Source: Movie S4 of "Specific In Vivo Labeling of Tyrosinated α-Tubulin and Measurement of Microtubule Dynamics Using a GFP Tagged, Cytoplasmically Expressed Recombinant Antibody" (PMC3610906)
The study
The authors express a GFP-tagged recombinant antibody fragment against tubulin (scFv 2G4) in cultured mammalian cells and test how it behaves as a label for microtubules in living cells. They use photobleaching to examine its exchange, and compare it with GFP-tau, a GFP-tagged microtubule-associated protein.

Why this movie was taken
It is the GFP-tau comparison. Living LLCPK cells (pig kidney epithelial line), transfected 20-24 h earlier with GFP-tau (the form with three microtubule-binding repeats), are kept at 37°C and imaged by laser scanning confocal microscopy (63x objective, 1.1 µm optical section). Single panel, greyscale: brightness is GFP-tau fluorescence. The red box marks the region targeted by the bleaching laser (488 nm at full power) at 3.3 s; frames before that are pre-bleach. The box is drawn in the frames before and after bleaching. The printed clock runs from 0.0 to 33.7 s over 20 frames, on average about 1.8 s apart. Scale bar 2 µm.

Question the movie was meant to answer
What happens to GFP-tau fluorescence inside and around the boxed region after bleaching, and over what time?

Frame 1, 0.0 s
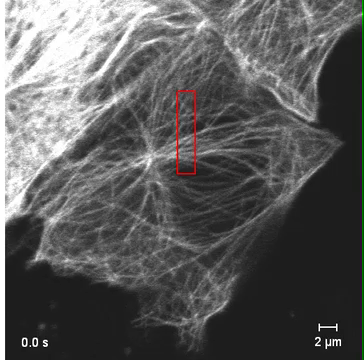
The central LLCPK cell is in interphase, with microtubules radiating from a bright focus, almost certainly the centrosome, and curving out to the cell edges. GFP-tau makes them visible: its repeats bind along the outside of the microtubule lattice, so brightness reports bound tau rather than tubulin itself. The haze between filaments probably combines unbound GFP-tau with microtubules out of focus. A darker oval beside the centrosome, crossed by curved filaments, is probably where the nucleus lies, since tau is largely kept out of it. Neighbouring cells differ in brightness, the upper left one strongly so, as expected when transfected cells express different amounts; heavy tau loading can also bundle and stabilise microtubules.

The bleach will destroy GFP fluorescence in a strip about 2 by 9 µm next to the centrosome, ideally leaving the microtubules intact. Fluorescence could return as bleached tau unbinds and unbleached tau from the cytoplasm replaces it, as tau diffuses along the lattice, or as microtubules grow or slide in. Rapid exchange should restore signal along whole filaments at once, whereas growth should advance from their ends.

The strip is still unbleached: continuous filaments run through it, giving the baseline for judging recovery.

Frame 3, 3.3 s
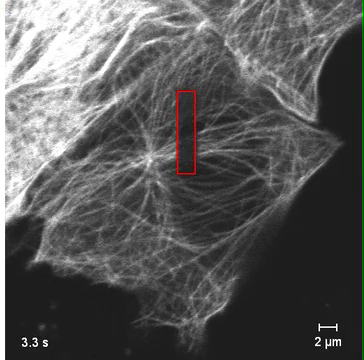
The bleaching pulse has destroyed most of the fluorescence of GFP-tau along the stretches of microtubule crossing the strip, leaving tau bound there but dark. The filaments were continuous through 1.8 s and by 3.3 s can hardly be made out inside the box, where about a quarter of the earlier signal is left. They can still be followed up to both edges, including on the side facing the centrosome, though signal within about 1.5 µm of the box has also fallen by roughly 5-20%, most right at the edge. The laser's fringe, or dark tau already spreading out during the pulse, could cause this. The same arrays keep their positions on either side, with no visible recoil or shortening, so the microtubules are probably intact and only their label is lost, though severing inside the dark strip cannot yet be excluded.

Most of the haze is gone from the strip too, so unbound GFP-tau was probably bleached along with the bound. Freely diffusing protein should cross 2 µm in well under a second, so this frame probably catches the bleach itself or the moment after it, and the faint remaining signal may include free tau already returning. Bound label has not visibly begun to recover, and this is the low point from which to time it.

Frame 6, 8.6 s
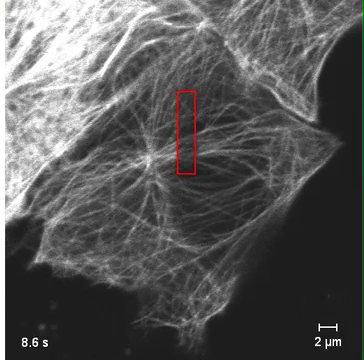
Unbleached GFP-tau is already repopulating the bleached stretches of microtubule. Faint filaments emerge inside the strip by about 5-7 s, and by 8.6 s several cross its full width, most clearly in the bundle running from the centrosome toward the cell's pointed corner. They join the bright segments on both sides, which makes severing unlikely: the lattice survived and only its label was lost.

The signal rises across the strip with no clear front advancing from one edge. That favours turnover, with dark tau unbinding and fluorescent tau from the cytoplasm taking the vacated sites. Plus-end growth in mammalian cells, typically 0.1-0.3 µm/s, would cover only about 0.5-1.6 µm in 5.3 s, and it would not relabel many filaments together. Tau diffusing along the lattice from the edges could contribute over so narrow a strip.

Recovery is still partial, with filaments in the strip dimmer than their flanks, so much of the bound tau there is probably still bleached.

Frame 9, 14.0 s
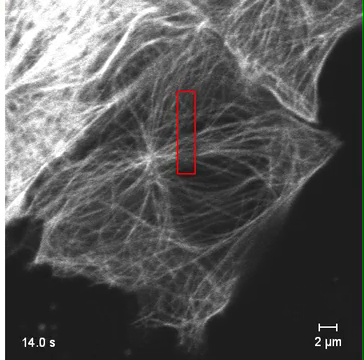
GFP-tau keeps exchanging on the bleached stretches of microtubule, and by 14.0 s, about 10.7 s after the bleach, roughly half of the lost signal has returned, compared with about a third at 8.6 s. The bundle running from the centrosome toward the pointed corner can now be followed through the strip, and finer filaments are visible in its upper part. They are still clearly dimmer than their flanks, so about half of the loss remains. The change is gradual and smaller than the initial return from near-darkness, as expected when the fraction of dark tau still to be replaced shrinks.

The bleached zone fills in where it was made, without drifting outward or leaving a dark notch on the filaments beyond the box. Sliding or bulk transport of the microtubules therefore contributes little, and the main arrays hold their courses. The flanks within about 1.5 µm of the box keep the slight dimming they took at the pulse, but it neither deepens nor widens relative to the rest of the cell. The released dark tau therefore probably disperses into the much larger cytoplasmic pool rather than collecting beside the strip. Diffusion along the lattice remains possible as a contribution.

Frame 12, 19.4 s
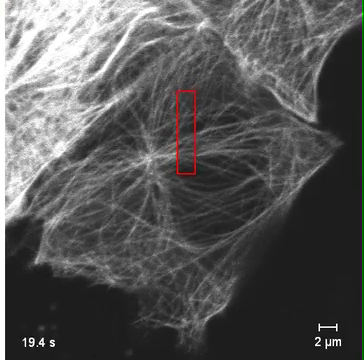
GFP-tau is still replacing dark molecules on the bleached microtubules, with somewhat more than half of the lost label now restored. By 19.4 s, about 16 s after the bleach, the bundle from the centrosome toward the pointed corner runs through the strip without a break, yet the strip is at only about 70% of its earlier level once the dimming of the rest of the cell is allowed for. The gain since 14.0 s is about a tenth of the lost signal, against a third in the first five seconds after the bleach, so exchange has slowed but has not reached a steady mix.

In neuron-like cells, a single tau molecule stays at one binding site for only tens of milliseconds before hopping to the next (PMC9205779). Recovery over many seconds therefore probably reflects repeated rebinding, which slows tau's passage through a region dense with microtubules, rather than one long-lived bound state. The centrosome and main arrays hold their positions while their label turns over, so tau is exchanging on a lattice that is largely stationary over this interval.

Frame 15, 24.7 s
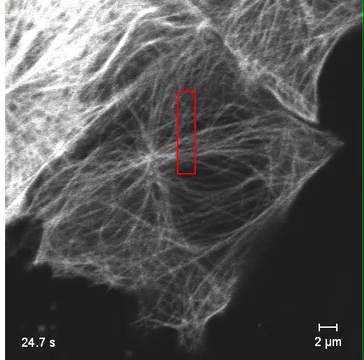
GFP-tau exchange in the strip continues slowly and has not levelled off. By 24.7 s, about 21 s after the bleach, the bundle from the centrosome toward the pointed corner crosses with no clear break, and finer filaments can be traced above it. Another 7-9% of the lost signal has returned since 19.4 s, little less than in the interval before, bringing the total to about two thirds and the strip to roughly three quarters of its earlier level.

The continuing rise means that much of the remaining dark tau can still exchange, only slowly, as expected if rebinding delays its escape from dense microtubules or if some of it is held more tightly. The pulse removed only about 4% of the cell's label, so dilution by mixed dark tau cannot account for the remaining shortfall of about a quarter against the rest of the same cell.

The centrosome and main arrays stay in place, with only slight shifts of individual filaments, so tau turnover, rather than replacement of the microtubules, still best explains the recovery.

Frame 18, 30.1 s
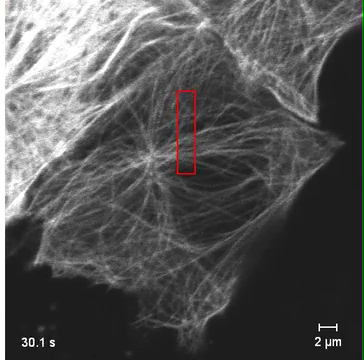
GFP-tau in the strip is still gaining label, though ever more slowly, so binding and release have not yet fully evened out the mix of bright and dark molecules. From 24.7 to 30.1 s, the bundle from the centrosome toward the pointed corner stays continuous through the strip, and about 7% more of the lost signal returns once the general dimming is allowed for. Some three quarters of the loss is now recovered about 27 s after the bleach. The remaining deficit of about a fifth leaves room for a slowly exchanging tau population, or simply for slow escape through repeated rebinding.

The unbleached neighbours have dimmed gradually since the start, one of them by about 10%, and regions of the target cell far from the strip by about 15%. The neighbours are separate cells, so diluted dark tau cannot explain their loss; slow bleaching by the imaging scans or a small focus change could. This dimming hides part of the gain in the strip from the eye.

The centrosome and main arrays hold their places while individual filaments shift slightly, as expected of living microtubules that came through the bleach without obvious damage.

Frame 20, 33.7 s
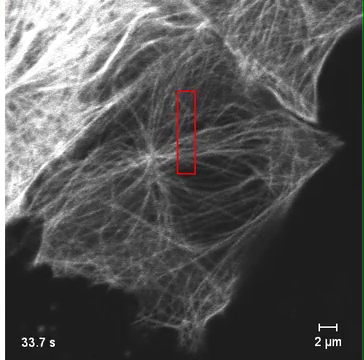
GFP-tau in the strip gains little more label by the end of the movie, about 30 s after the bleach. The bundle from the centrosome toward the pointed corner still crosses without a break, and over these last seconds its brightness changes hardly more than between neighbouring frames. The curve is thus close to flat, but the interval is too short to show that exchange has reached balance. The strip ends at roughly 80% of its earlier level relative to the rest of the cell, with about three quarters of the lost signal regained. Around it the microtubule arrays keep their layout with only small filament shifts, and the unbleached neighbours dim by no more than about 1%.

Over the whole record, tau regained visible label within a few seconds, recovered half of its loss in about 11 s and about three quarters by the end, slowing throughout, on microtubules that stayed in place. It is therefore a mobile, reversible microtubule label here, with a minority not replaced within 30 s. In HeLa cells a tau sensor likewise recovered in two phases with a mobile fraction of about 89% (PMC7738341). The movie cannot separate tau's unbinding rate from slowed diffusion through repeated rebinding; bleaching strips of different widths would help. Some GFP may also have returned spontaneously from a reversible dark state, which bleaching fixed cells would test.

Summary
GFP-tau binds reversibly along microtubules that radiate from the centrosome of an interphase LLCPK cell, so brightness mainly reports where tau sits on the lattice. At 0.0 s, filaments run unbroken through the target strip. By 3.3 s the laser has destroyed about three quarters of the GFP signal there, on filaments and in the haze between them, while the same arrays stay labelled up to both edges, slightly dimmed within about 1.5 µm. Fluorescent tau begins to reappear on the bleached stretches by about 5-7 s, and at 8.6 s faint filaments cross the strip. Label returns across the strip without a visible front, half of the loss within about 11 s of the bleach, then ever more slowly; it is still rising at 24.7-30.1 s and close to flat only in the last few seconds. The main arrays keep their courses throughout. The likeliest explanation is that bleached tau unbinds and disperses while unbleached tau from the cytoplasm binds, probably with many rebinding events. Microtubule growth or transport seems to contribute little.

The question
GFP-tau fluorescence in the box falls to about a quarter of its earlier level at 3.3 s. Allowing for the general dimming of the cell, about a third of the loss has returned by 8.6 s, half by 14.0 s, 60% by 19.4 s, two thirds by 24.7 s and three quarters by 33.7 s, when the strip stands at roughly 80% of its earlier level. Around the box, filaments stay labelled and in place; a slight dimming within about 1.5 µm dates from the pulse and does not spread outward. Remote parts of the cell lose about 15-18% over the movie and an unbleached neighbour about 10%, as expected of imaging bleaching. The movie clearly answers whether and roughly when tau recovers. It only partly answers how fast and how completely: one cell, 30 s of recovery and display brightness rather than raw intensities cannot separate an immobile fraction from slow exchange, or give tau's unbinding rate. In the companion movie of the 2G4-GFP antibody fragment, half of the loss returns in about 3 s in a strip of similar width, so tau recovers more slowly in these two examples.

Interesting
1. The main microtubule arrays barely rearrange over 34 s, although growing or shrinking ends could travel micrometres in that time. Tau may be stabilising them, but crowded arrays hide individual ends, so confidence is low to moderate. Tracking a plus-end marker such as tagged EB3 at different tau levels would test this.

2. The strongly expressing neighbour carries thicker, more sweeping bright bands than the bleached cell. High tau may bundle microtubules, as tau overexpression does in other non-neuronal cells (PMC4962469); overlap, cell thickness or the saturated display of this cell could look similar, so confidence is moderate. Super-resolution or electron microscopy across expression levels would test bundling, and bleaching bright and dim cells would show whether exchange depends on tau load.

3. Filaments curve across the dark oval beside the centrosome, probably the nucleus, and bands follow the cell's margin. Microtubules may be bending around the nucleus and the cell cortex. Confidence is moderate for the nucleus and low for a mechanical role. A DNA dye with z-stacks, then nuclear displacement or micropatterned cell shapes, would test both.

